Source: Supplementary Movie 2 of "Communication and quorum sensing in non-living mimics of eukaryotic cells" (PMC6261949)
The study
The authors use microfluidics to make porous polymer microcapsules ("cell-mimics"), each containing a clay-DNA hydrogel compartment they call an artificial nucleus, which holds the DNA. They supply E. coli cell-free transcription and translation (TX-TL) reagents from outside and test gene expression and exchange of signals between mimics. No living cells are present.

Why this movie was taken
It is part of the basic characterisation of a single type of cell-mimic. The mimics hold two plasmids: pT7-tetR-sfGFP, encoding the fluorescent fusion protein TetR-sfGFP, and an array plasmid with 240 copies of tetO, the DNA sequence that TetR binds. TX-TL reagents were added at 0 h. Single panel: brightfield (grey) merged with sfGFP fluorescence (green, reports TetR-sfGFP). The polymer membranes are not fluorescently labelled. Spinning disk confocal microscope; reactions incubated at 29 °C. 19 frames, printed clock from 0 to 180 min (about 10 min per frame if evenly spaced). Scale bar 50 µm.

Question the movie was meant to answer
Does sfGFP fluorescence change after TX-TL reagents are added and, if so, when, where within the cell-mimics, and how similarly from one mimic to another?

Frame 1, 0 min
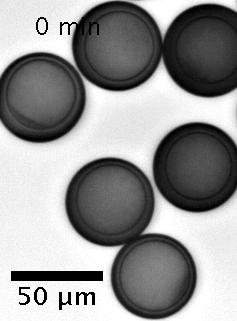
These six cell-mimics are non-living gene-expression reactors, each about 45-50 µm across, with a porous polymer shell enclosing a clay-DNA hydrogel that acts as an artificial nucleus. The gel retains two plasmids, while the transcription and translation machinery must diffuse in through the shell. T7 RNA polymerase should then transcribe tetR-sfGFP from its T7 promoter, and ribosomes should translate the mRNA into a fusion protein that fluoresces only after folding and chromophore maturation. TetR binds tetO as a dimer, so the 240-copy array gives the product a reason to collect on the hydrogel DNA rather than escape through the pores. The movie therefore tests both expression and capture: when sfGFP appears, whether it concentrates in the nucleus, and whether neighbours keep pace.

At 0 min the reagents have just been added, and no mimic shows detectable sfGFP, so there is no visible pre-existing reporter to confuse with new synthesis. The mimics are intact and similar in size, some touching. Brightfield shows a thick dark rim and an inner circular boundary, probably the inner face of the shell; the gel itself cannot be clearly outlined. Two mimics look darker throughout, which may reflect shell thickness or focus and says nothing yet about their DNA content.

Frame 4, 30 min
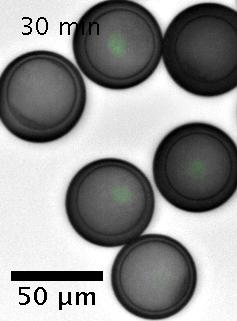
The cell-mimics have begun making TetR-sfGFP, and the first detectable protein is already concentrated in one place. No mimic shows signal through 20 min. By 30 min three contain a distinct patch roughly 10 µm across, and the mimic at the bottom of the cluster has at most a trace. The lag probably combines reagent entry, mRNA build-up, translation and chromophore maturation, plus the time needed to pass the detection limit.

Each patch sits well inside the shell, central or off-centre, and probably marks the clay-DNA nucleus that brightfield could not outline. Free protein of this size should spread through the lumen within about a minute, so a compact patch implies retention. Binding to tetO is the expected cause, although nonspecific sticking to clay could contribute.

Two mimics remain dark despite sharing the same bath. They may be expressing more slowly, or their nuclei may lie outside the confocal plane.

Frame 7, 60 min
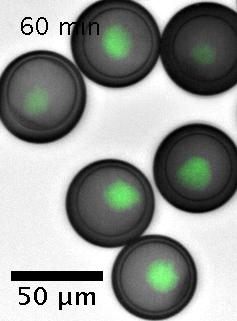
All six cell-mimics now hold TetR-sfGFP, each concentrating it in a single nucleus. Each mimic most likely makes its own, though porous shells could also let a nucleus capture protein made by a neighbour. The mimic at the bottom of the cluster has a clear patch by 40 min and by 60 min is among the brightest, so a late start does not mean low output. The two that were dark at 30 min were delayed rather than inactive: the left one shows faint signal at 40 min, the upper-right one clearly by 50 min, and both remain weakest. Their nuclei may hold less DNA, receive reagents more slowly or lie partly out of focus.

The brighter patches widen to roughly 15-19 µm. Dim gel margins crossing the detection limit would explain part of this, but width at half of each patch's own peak also grows, from about 11 to 13-14 µm between 40 and 60 min. Binding that spreads outward through the gel, or gel swelling, may therefore contribute.

The surrounding lumen and bath stay dark while nuclear signal keeps rising, so the gel holds what can be seen. Dark lumens do not prove that every molecule is captured, because unbound protein could leave through the shell and be diluted in the bath. The case for retention is stronger, but tetO binding cannot be separated from sticking to clay.

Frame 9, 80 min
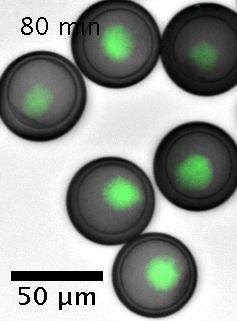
The cell-mimics are adding TetR-sfGFP at about their fastest rate, and their nuclei keep taking it up. All six nuclei brighten through 70 and 80 min. Because sfGFP typically matures within minutes, a rise this sustained probably reflects continuing translation rather than older protein finishing its folding.

The late starters gain proportionally most: from 60 to 80 min peak brightness rises by about two thirds in the upper-right nucleus, half in the left and a third in the middle-right. They remain the dimmest, so they narrow the gap without closing it, as a delayed start on a similar course would predict. The brightest cores look nearly flat because the display is saturated, which hides further accumulation there.

The nuclei also broaden. Even in the unsaturated ones, width at half of peak grows by 1-2 µm, to about 12-13 µm in the left and upper-right nuclei. A fixed detection limit should not change that measure much, so the outer gel is probably gaining protein faster than the centre, for instance as central binding sites fill first. Slight swelling is also possible. Lumens remain dark, showing retention, although unbound protein could be escaping into the bath unseen.

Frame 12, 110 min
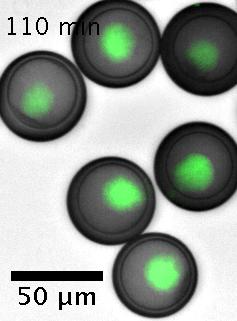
TetR-sfGFP is still accumulating substantially, but more slowly. The dimmer nuclei are the best gauge because the brightest cores are display-saturated: from 80 to 110 min peak brightness rises by a little over a third in the left and upper-right nuclei and by about a quarter in the middle-right one. Summed over each of these nuclei, the gain per 10 min is about 10-30% below that of the previous 20 min. Net supply is probably starting to fall as the reaction consumes resources or accumulates by-products, the usual proposals for slowing batch cell-free reactions, where the exact cause is often unresolved (PMC6281764). Filling of binding sites or photobleaching could also contribute.

The unsaturated left and upper-right nuclei broaden by a further 1.3 µm or so at half of peak, consistent with protein continuing to fill the outer gel.

Faint signal also appears away from the nuclei: a spot at the outer edge of the upper-right shell, detectable from about 80-90 min, and from 100 min a small spot in the middle-right shell on the side facing the central mimic. By 110 min the facing shell of the central mimic glows weakly too. These may be protein stuck to polymer or stray clay-DNA, or light spilling from the bright nuclei. Nearly all visible reporter remains nuclear, and the left and upper-right nuclei are still dimmest.

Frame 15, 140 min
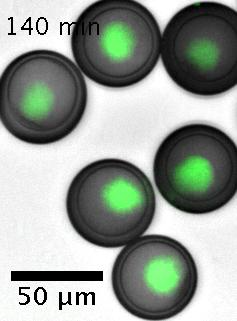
The cell-mimics are slowing toward a plateau in TetR-sfGFP but have not reached it. From 110 to 140 min peak brightness still rises by about 10-13% in the left, upper-right and middle-right nuclei, and the total signal in each rises by roughly 20-30% because their margins are brightening as well. The gain per 10 min is now about half to four fifths of that in the preceding 30 min. Supply is therefore probably declining but not exhausted, consistent with a TX-TL reaction running down. By 140 min the middle-right core also reaches the display ceiling, leaving only the left and upper-right nuclei as full gauges.

The nuclei widen by another 0.5-1 µm at half of peak and keep compact outlines, so new protein is still being held in the gel. Bound reporter is either released slowly or recaptured before it escapes. A dense tetO array would favour rebinding, but sticking to clay could look the same.

The faint glow in the facing shells of the middle-right and central mimics has roughly doubled since 110 min. That growth could be escaping protein adsorbing to polymer, or scattered light from nuclei that have themselves brightened. The left and upper-right nuclei remain dimmest.

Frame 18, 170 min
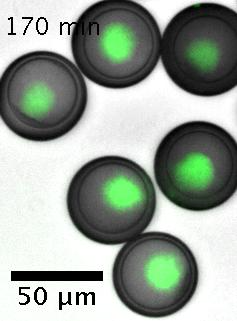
The cell-mimics are settling onto a TetR-sfGFP plateau. From 140 to 170 min the upper-right nucleus still gains about 10% in peak brightness and in total signal. The left one gains a few percent at its peak but almost nothing in total, and neither widens. Net accumulation is therefore nearly over wherever the display can still show a gain. A largely spent TX-TL reaction remains the likeliest reason, though slow synthesis balanced by loss would look the same.

The nuclei stay compact, which supports retention long after the fastest accumulation. However, not everything outside them stays dark. The glow in the facing shells of the middle-right and central mimics strengthens and spreads along the lower part of the middle-right mimic. From about 150 min a faint haze also emerges in the bath near the lower mimics and rises steadily to 170 min, while the bath between the upper and lower groups shows none. Reporter escaping through the shells and collecting outside would produce this, and would mean capture is not complete. The signal is close to the lowest the display can show and is uneven, so light from the bright nuclei or uneven illumination cannot be excluded.

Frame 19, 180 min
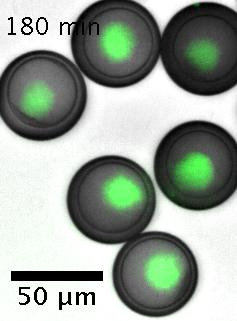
The cell-mimics finish the movie at a TetR-sfGFP plateau. From 170 to 180 min the unsaturated left and upper-right nuclei neither brighten, fade nor spread beyond about 2%, and all six keep their reporter compact. Net accumulation has stopped as far as the display can show, most likely because the TX-TL reaction is spent. The faint haze in the bath near the lower mimics and the glow in the facing shells persist.

Over the whole movie, signal becomes clear in the nuclei between 30 and 50 min, climbs fastest at about 50-110 min, and then slows gradually. The left and upper-right nuclei hold just under half of their final signal at 80 min and about 90% or more by 140 min, so most accumulation spans more than an hour and a half. All six mimics share this pattern but differ in onset and final brightness, perhaps through DNA content, reagent access or focal position.

Retention in the nucleus is well supported, but completeness is not: some reporter may have escaped. Attributing retention to tetO would need a control without the array, or tetracycline-triggered release.

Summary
These non-living cell-mimics make a DNA-binding protein and concentrate it in their artificial nuclei. TX-TL machinery is expected to enter through the porous shell, transcribe tetR-sfGFP from plasmid held in the clay-DNA gel, and translate it into a fluorescent fusion that can bind the tetO array. No reporter is detectable through 20 min. Three nuclei become visible by 30 min, two more by 40 min and the last clearly by 50 min. The lag probably combines reagent entry, mRNA build-up, translation, sfGFP maturation and the detection limit. In nuclei that the display does not saturate, TetR-sfGFP climbs fastest at about 50-110 min, is just under half of its final level at 80 min, reaches about 90% or more by 140 min and levels off by about 170 min. Reaction run-down is the likeliest cause. The nuclei stay compact, so the gel retains most visible protein, but a faint late glow in some shells and in the bath may be escaped reporter. Binding to tetO is the expected cause of retention, although sticking to clay would look the same.

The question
Yes, sfGFP fluorescence increases after TX-TL addition, and the movie answers when and where clearly. It is absent through 20 min, first visible at 30 min, present in all six mimics by 50-60 min, still rising at 110-140 min and steady from 170 to 180 min. Nearly all of it lies in one compact patch per mimic, presumably the nucleus. Similarity is answered only partly: all six follow the same course, but onset spans about 20 min and the left and upper-right nuclei stay dimmest throughout. Six mimics in one confocal plane, most display-saturated by the end, cannot give true yields. Each mimic's own expression and tetO-specific capture are not tested.

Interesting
First, onset does not predict final brightness: the bottom mimic lagged the first three, yet was among the brightest by 60 min. Reagent entry may set the delay, while DNA content or captured protein from neighbours sets the level. I am confident of the pattern but not the cause. Staining DNA, imaging z-stacks and adding array-only mimics would separate these.

Second, the nuclei broaden as they brighten. In the unsaturated left and upper-right nuclei, width at half of peak grows from about 10-12 µm at 60 min to 14-15 µm at 140 min, then stops. The outer gel may fill after the centre, as central binding sites saturate, or the gel may swell. I am fairly confident of the widening, unsure of the cause. Imaging stained DNA alongside the protein would tell.

Third, faint signal grows outside the nuclei: a spot on the upper-right shell from about 80-90 min, a spot and glow in the facing shells of the middle-right and central mimics from about 100 min, and a haze in the bath near the lower mimics from about 150 min. Escaped or adsorbed reporter would fit, but so might scattered light. Confidence in the shell signal is good; in the haze, low to moderate. Unmerged fluorescence, and purified TetR-sfGFP added to DNA-free shells, would test it.

